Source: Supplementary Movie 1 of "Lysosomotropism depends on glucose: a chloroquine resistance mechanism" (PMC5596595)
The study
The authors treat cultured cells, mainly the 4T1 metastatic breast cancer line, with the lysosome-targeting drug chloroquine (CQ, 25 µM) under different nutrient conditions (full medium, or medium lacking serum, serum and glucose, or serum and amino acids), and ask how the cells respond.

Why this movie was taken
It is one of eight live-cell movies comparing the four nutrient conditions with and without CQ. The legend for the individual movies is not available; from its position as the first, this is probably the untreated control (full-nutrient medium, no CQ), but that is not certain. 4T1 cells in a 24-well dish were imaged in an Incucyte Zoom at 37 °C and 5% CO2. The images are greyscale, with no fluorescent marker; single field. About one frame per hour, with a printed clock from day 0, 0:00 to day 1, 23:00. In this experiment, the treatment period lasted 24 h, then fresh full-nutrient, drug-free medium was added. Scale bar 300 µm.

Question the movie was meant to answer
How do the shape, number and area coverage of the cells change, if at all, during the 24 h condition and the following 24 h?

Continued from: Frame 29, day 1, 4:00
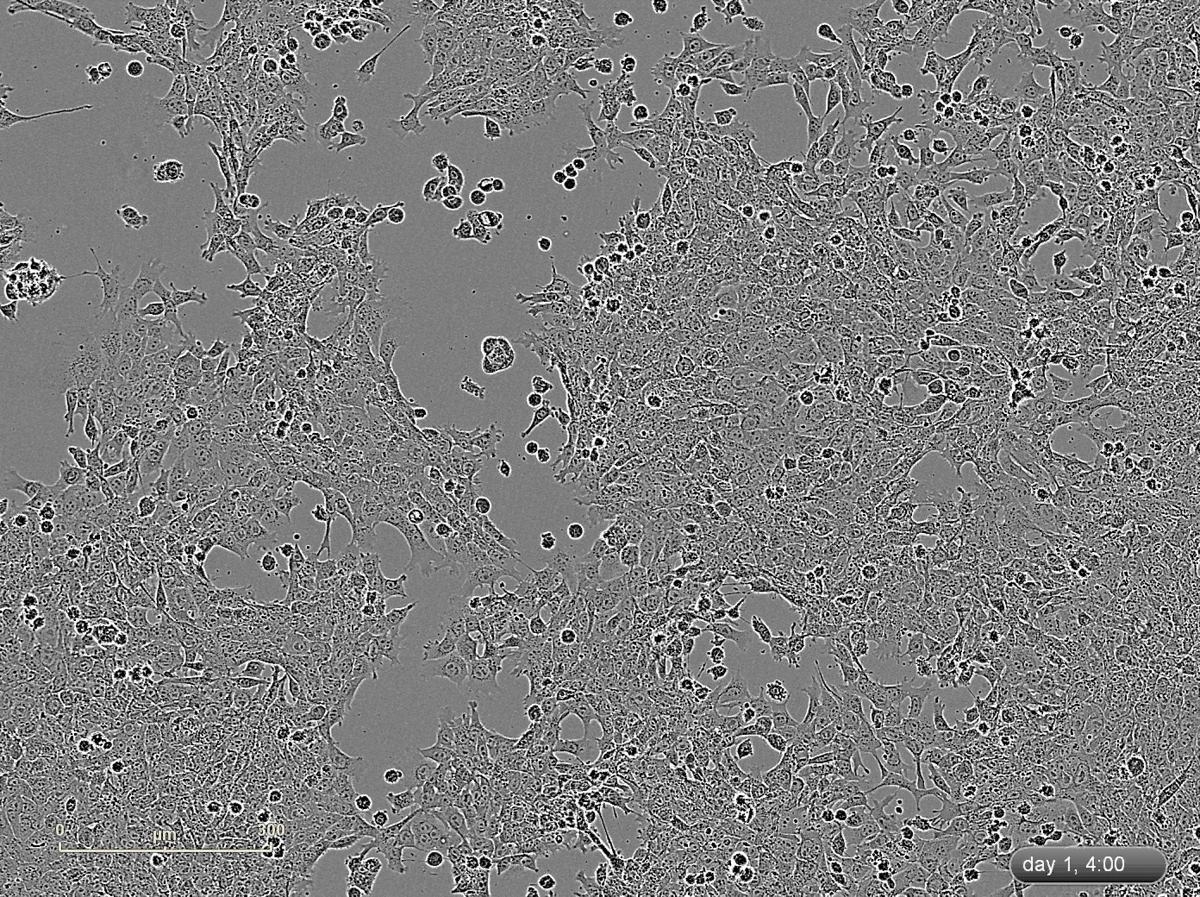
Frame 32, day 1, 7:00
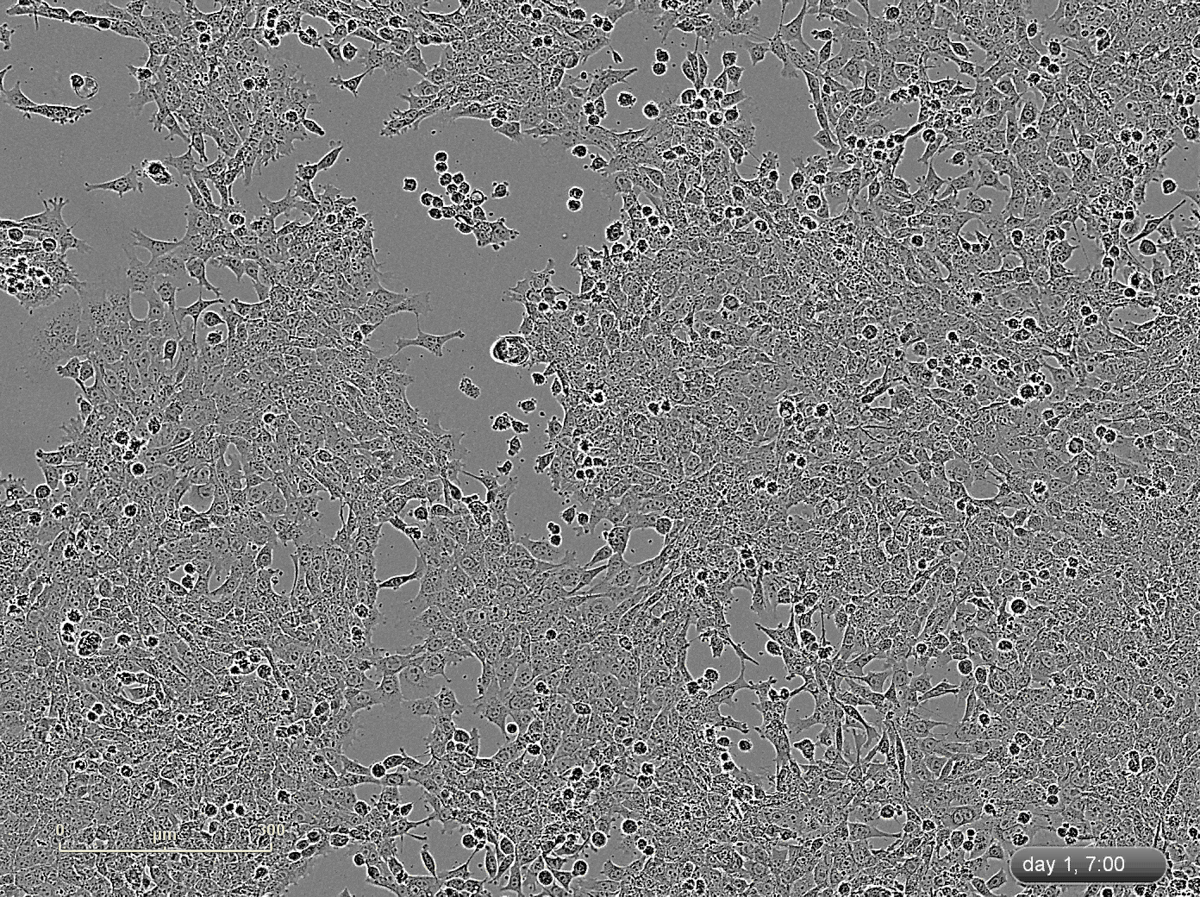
The left and lower-central 4T1 sheets are now fusing along a broad front, bringing cover to roughly 86%. Thin, broad cells bridge the space between them by 5:00; the oval gap trapped below then shrinks to about half its area by 7:00, and the left sheet's large internal hole nearly closes. This speed again points to crawling and spreading. Contraction still offsets some gains: on the right, earlier ovals refill as new ones open, and cells spanning the upper-right opening withdraw.

Some weakly attached cells regain their grip. The two compact bodies at the upper left appear to flatten by 6:00, favouring division over death, and the round cluster in the upper gap loosens while its lower end spreads. One cell leaves the left sheet and crawls into the central gap, probably as cell–cell adhesion yields to its own traction. Cover still rises nearly two percentage points per hour seven hours after the scheduled medium change, about the pace of late day 0, so fresh medium set off no large rebound, as expected if the culture was already fed.

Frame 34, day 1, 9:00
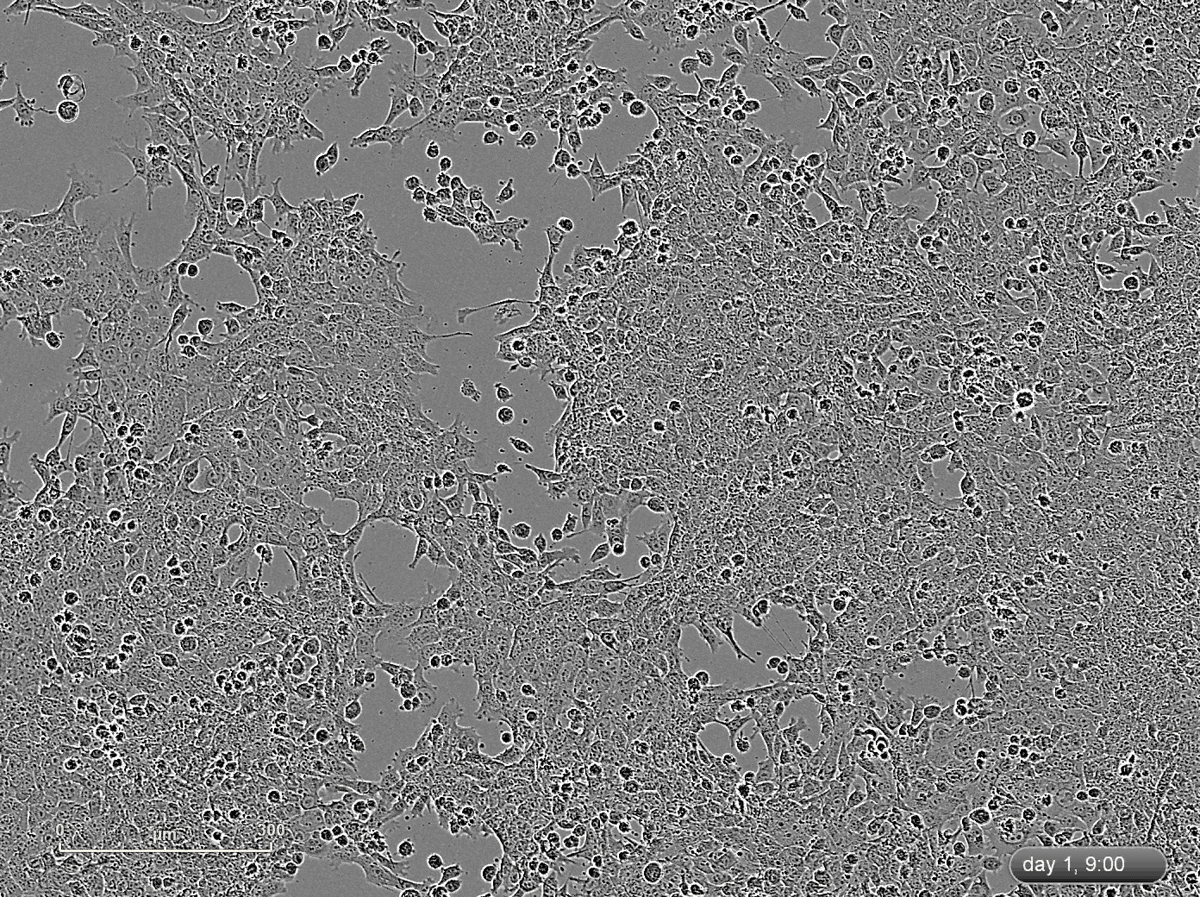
The 4T1 sheet's expansion stalls: after a further gain to 8:00, crawling and contraction cancel in the next hour, leaving cover at about 87%. At the far left, the compact group flattens and merges broadly with the left sheet, while cells take back over a third of the upper-right opening from which others had withdrawn. Meanwhile, the fusion between the left and lower-central sheets partly reopens. Its small upper gap grows from 8:00 into a large, smooth-edged oval by 9:00, probably because taut bordering cells pull inward after some contacts release. The lower-right cleft also widens, with thin processes left spanning it.

At the upper left, the spindle-shaped cell that had lain out on the open substrate has given way by 8:00 to two bodies joined by a thin process; at 9:00 one is round and the other small and stellate. These are not the bodies seen at 3:00, which had flattened nearer the sheet. This could be division, or contraction of two poorly attached cells. Beside them, a round cell carries a large clear blister, possibly membrane swelling before death. Elsewhere, most cells stay spread, with no sign of culture-wide stress.

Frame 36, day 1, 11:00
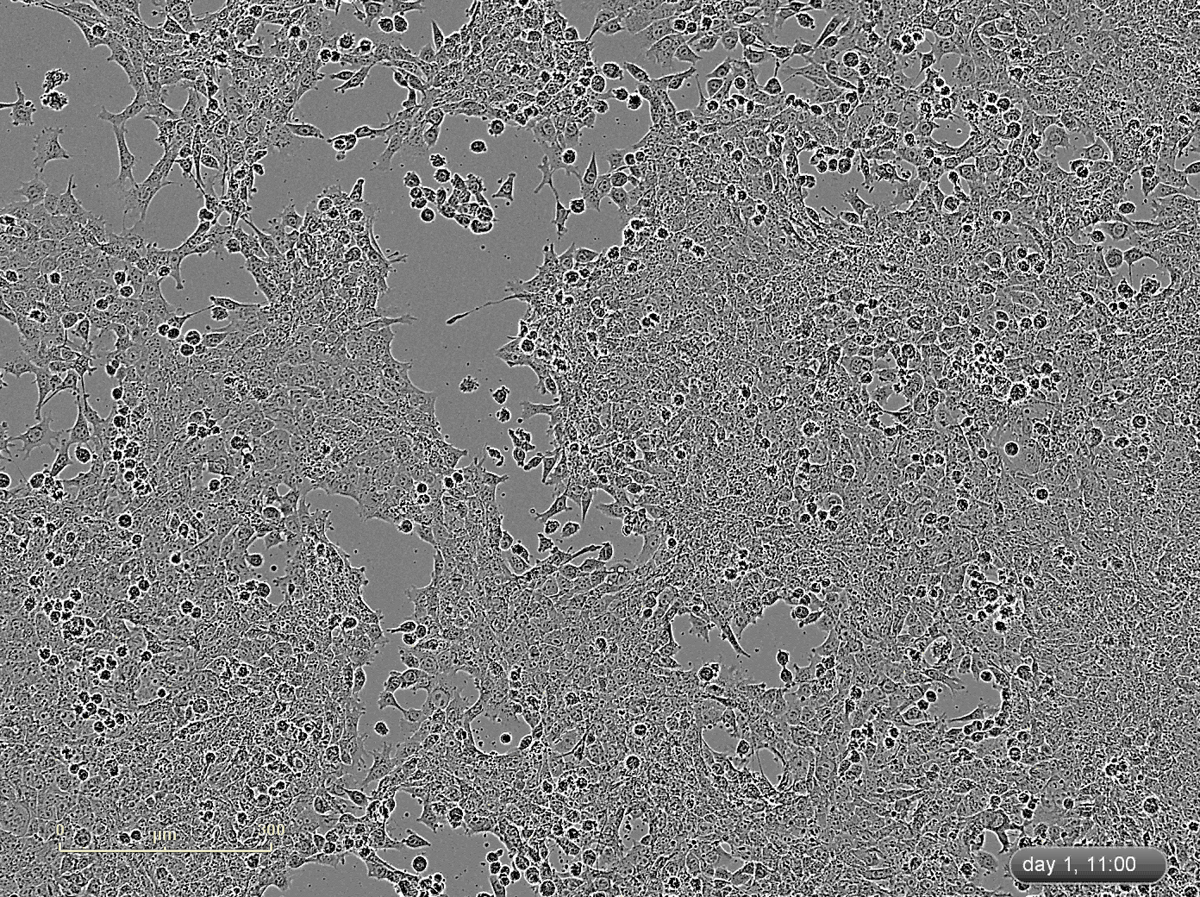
The 4T1 sheet keeps trading old openings for new ones, so cover gains only slightly, to just under 90%. Within the right-hand sheet, bordering cells crawl into a hole and fill it by 10:00, and others cover most of the upper-right opening, while smaller holes appear just below it. Broad, thin cells also narrow the lower gap between the left and lower-central sheets, and small holes beside the lower-right cleft close although the cleft itself stays open. By contrast, the strand above the reopened oval parts between 10:00 and 11:00, joining it to the gap above, probably because a few adhesions gave way under contractile tension. The compact group above the central gap rounds up at its lower end, so its earlier spreading was reversible.

At the upper left, the round cell of the pair seen at 9:00 and the blistered cell beside it turn into lobed, blebbed clusters by 10:00–11:00, which makes apoptosis likely for both, while the stellate cell stays attached. This loss is local: most cells stay flat and attached eleven hours after the scheduled medium change.

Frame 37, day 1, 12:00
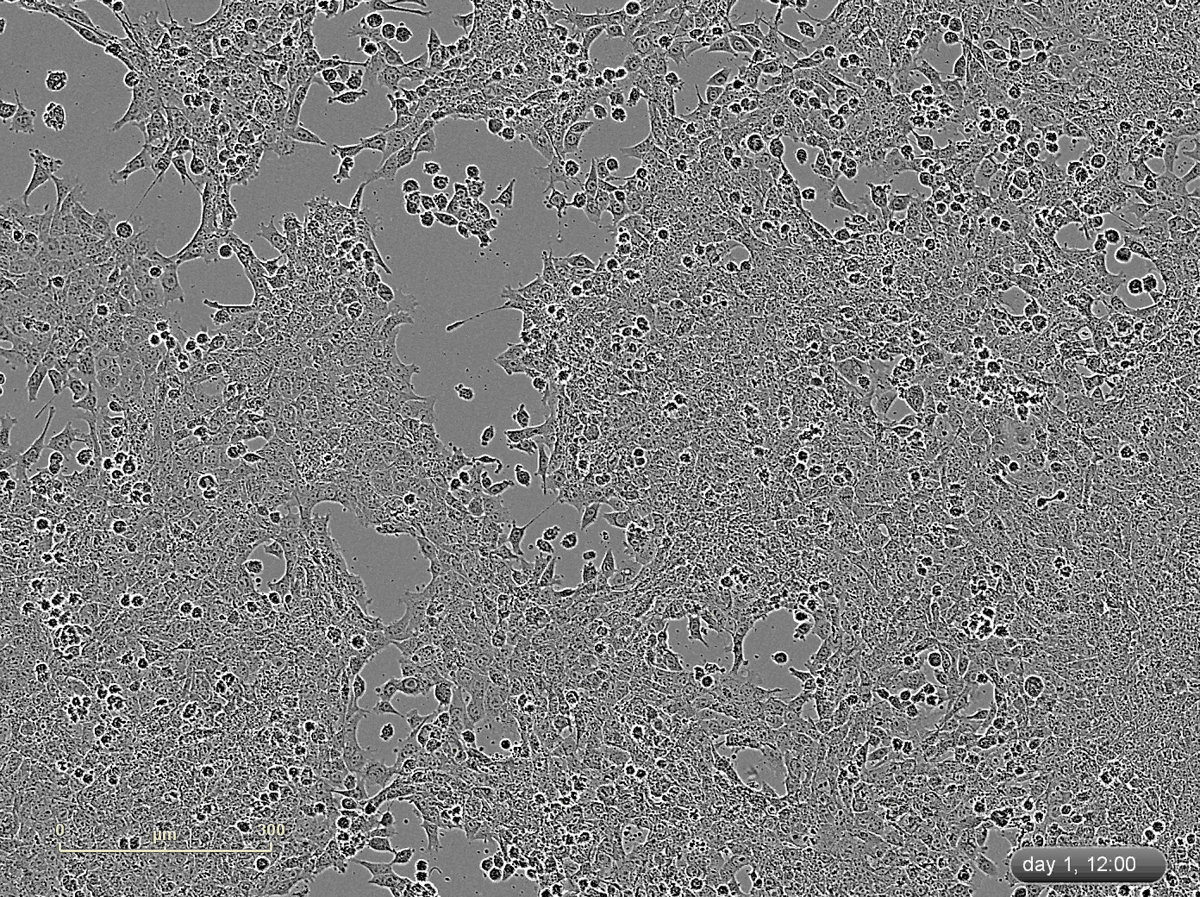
The 4T1 sheet is still exchanging openings, with cover little changed at just under 90%, but cell turnover shows more clearly. Within the right-hand sheet, a round cell is replaced in place by two small bodies joined by a thin bridge, the best candidate yet for late cytokinesis, although fragmentation of a dying cell could look similar. To its upper left, a large round cell in the crowded cluster becomes a lobed, granular clump, probably by apoptosis, while its neighbours stay packed.

Between the left and lower-central sheets, the parted strand has not re-formed, but bordering cells advance into the joined opening and shrink it by about a fifth, while thin cells below it cover more of the lower gap. Spindle-shaped and round cells also narrow the lower end of the central gap. Near the right edge, flat cells give way to round ones and a smooth-edged opening widens, probably through contraction or mitotic rounding. Attachment elsewhere remains firm, with no culture-wide retraction.

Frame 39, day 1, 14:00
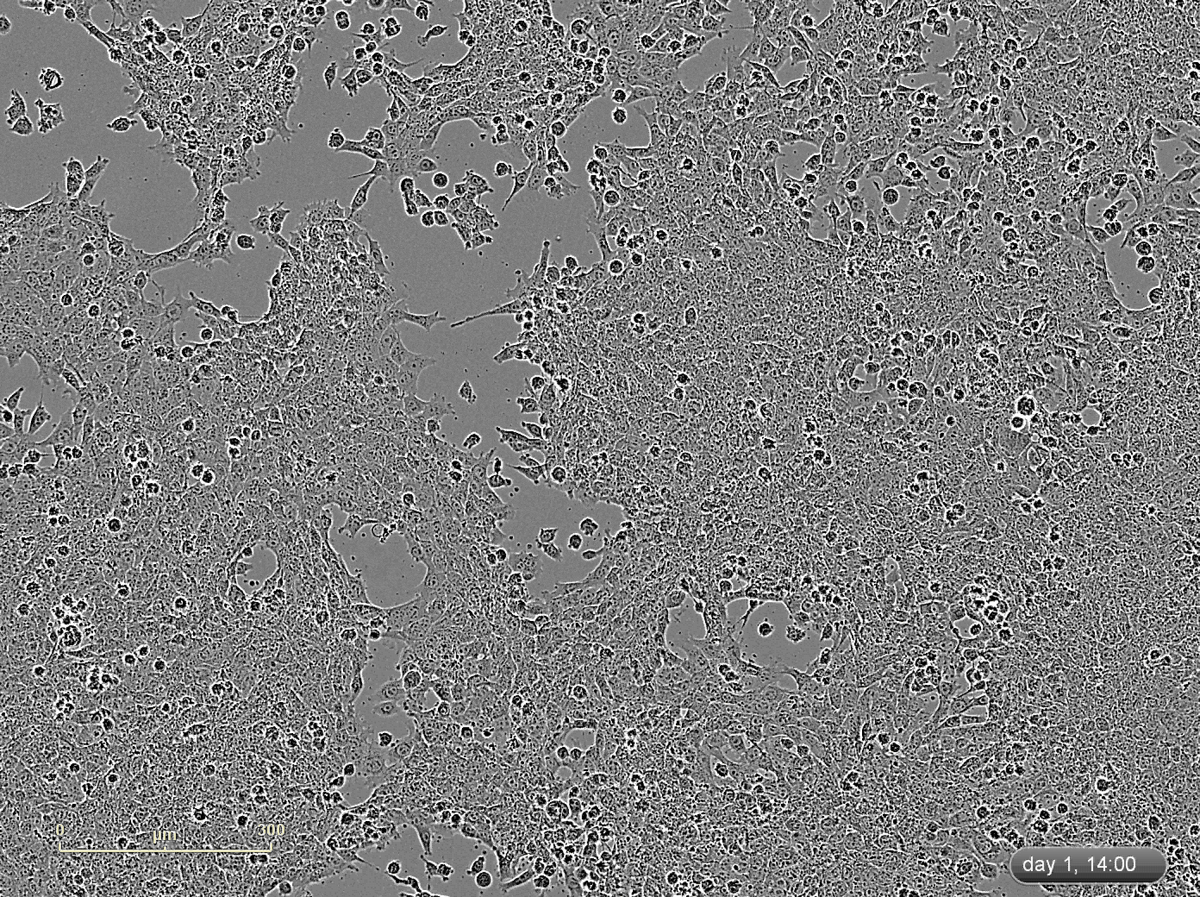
The 4T1 sheet is still gaining ground inside while its loosely linked upper regions come apart, leaving cover at about 90%. In the lower right, spread cells fill the smooth-edged opening by 14:00, and others cover much of the ground between the round cells farther up. Across the central gap, a tapered cell from the central sheet and a protrusion from the left sheet nearly meet, probably through active crawling. Against this, the cells separating two openings in the upper gap part by 13:00, and the joined opening is wider at 14:00. Cells also draw back from the right-edge opening, probably under contractile tension.

The joined pair seen at 12:00 has become two round bodies lying side by side, still together at 14:00. Two bodies of similar size, rather than many fragments, support a completed division, but neither has flattened onto the crowded sheet, so their survival is uncertain. The crowded cluster above them thins and flatter cells appear, through respreading or loss of dead cells. Damage remains local, with no culture-wide retraction.

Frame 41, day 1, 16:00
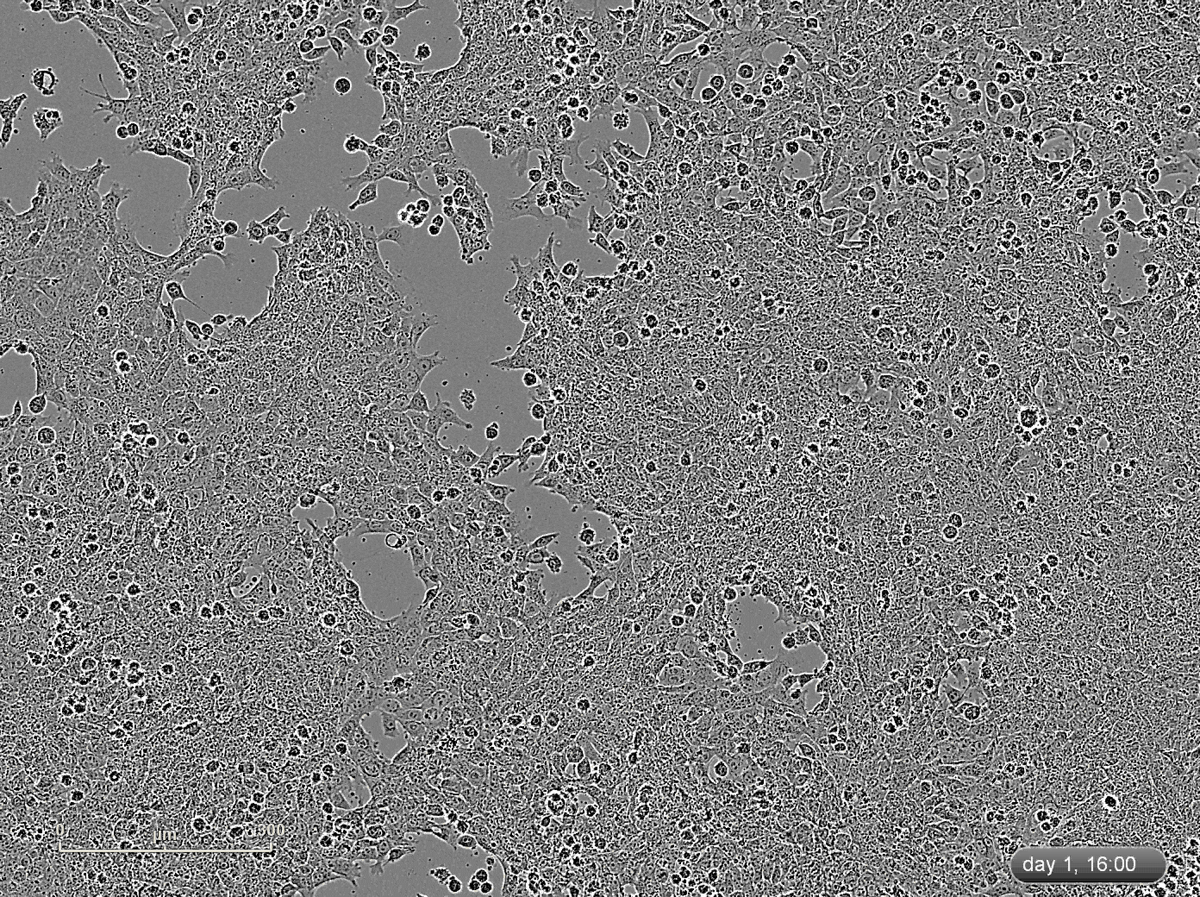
The 4T1 sheet is gaining ground again, with cover now just over 90%, because more gaps are closing than opening. The left and lower-central sheets fill most of the lower gap between them by 15:00, and broad thin cells close one lobe of the lower-right hole. At this speed the closure is probably crawling and spreading more than division. The right-edge opening widens at 15:00, then narrows by 16:00 as cells spread across its lower end, another cycle of contraction and refilling.

The near-contact across the central gap was not a lasting bridge: the tapered cell has withdrawn by 15:00. Round and spindle-shaped cells join the two sides lower down instead. At the upper left, cells along the left sheet's margin flatten and extend upward.

In the right-hand sheet, a large dark round cell gains a rim of small bodies, possibly blebs of a dying cell or loosely attached neighbours. Most cells stay spread sixteen hours after the scheduled medium change.

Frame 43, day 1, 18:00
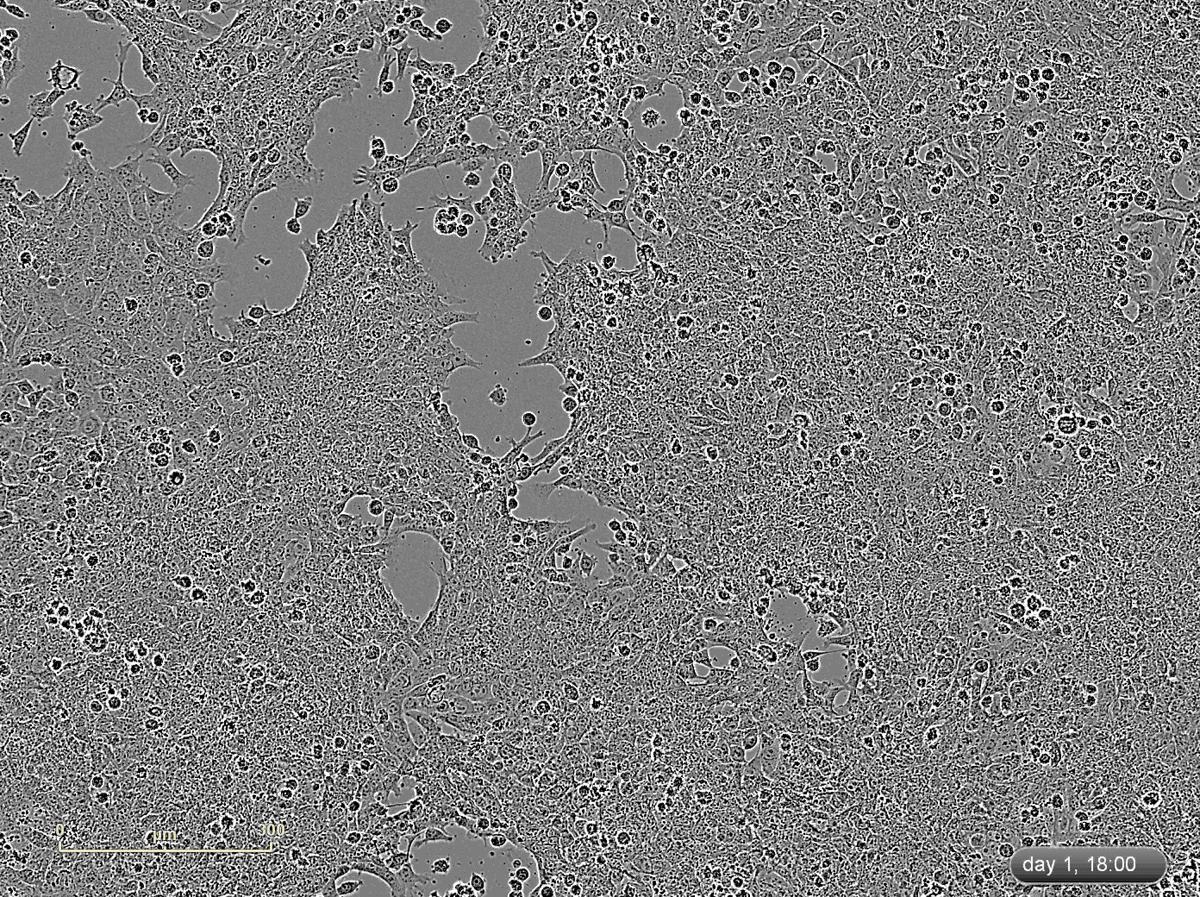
The 4T1 cells are still closing gaps, with cover at about 93%. The left-edge hole shrinks and is filled by 18:00. Spread and spindle-shaped cells cover most of the right-edge opening, and the oval between the left and lower-central sheets narrows. In the upper gap, tapered cells join into a bridge that divides the space below it. Closure within two hours again suggests crawling, with bordering cells holding taut, smooth edges. Opposing protrusions reach into the central gap without meeting, while the upper-left passage stays open and a small hole appears beside the lower-right one.

Between 17:00 and 18:00 the whole field jumps sideways by about 40 µm, which is not migration.

The large dark round cell in the right-hand sheet stays whole and granular while some small bodies around it spread apart, so these were more likely loosely attached neighbours than blebs. A slit beside it opens at 17:00 and nearly closes an hour later. The sheet shows no culture-wide retraction.

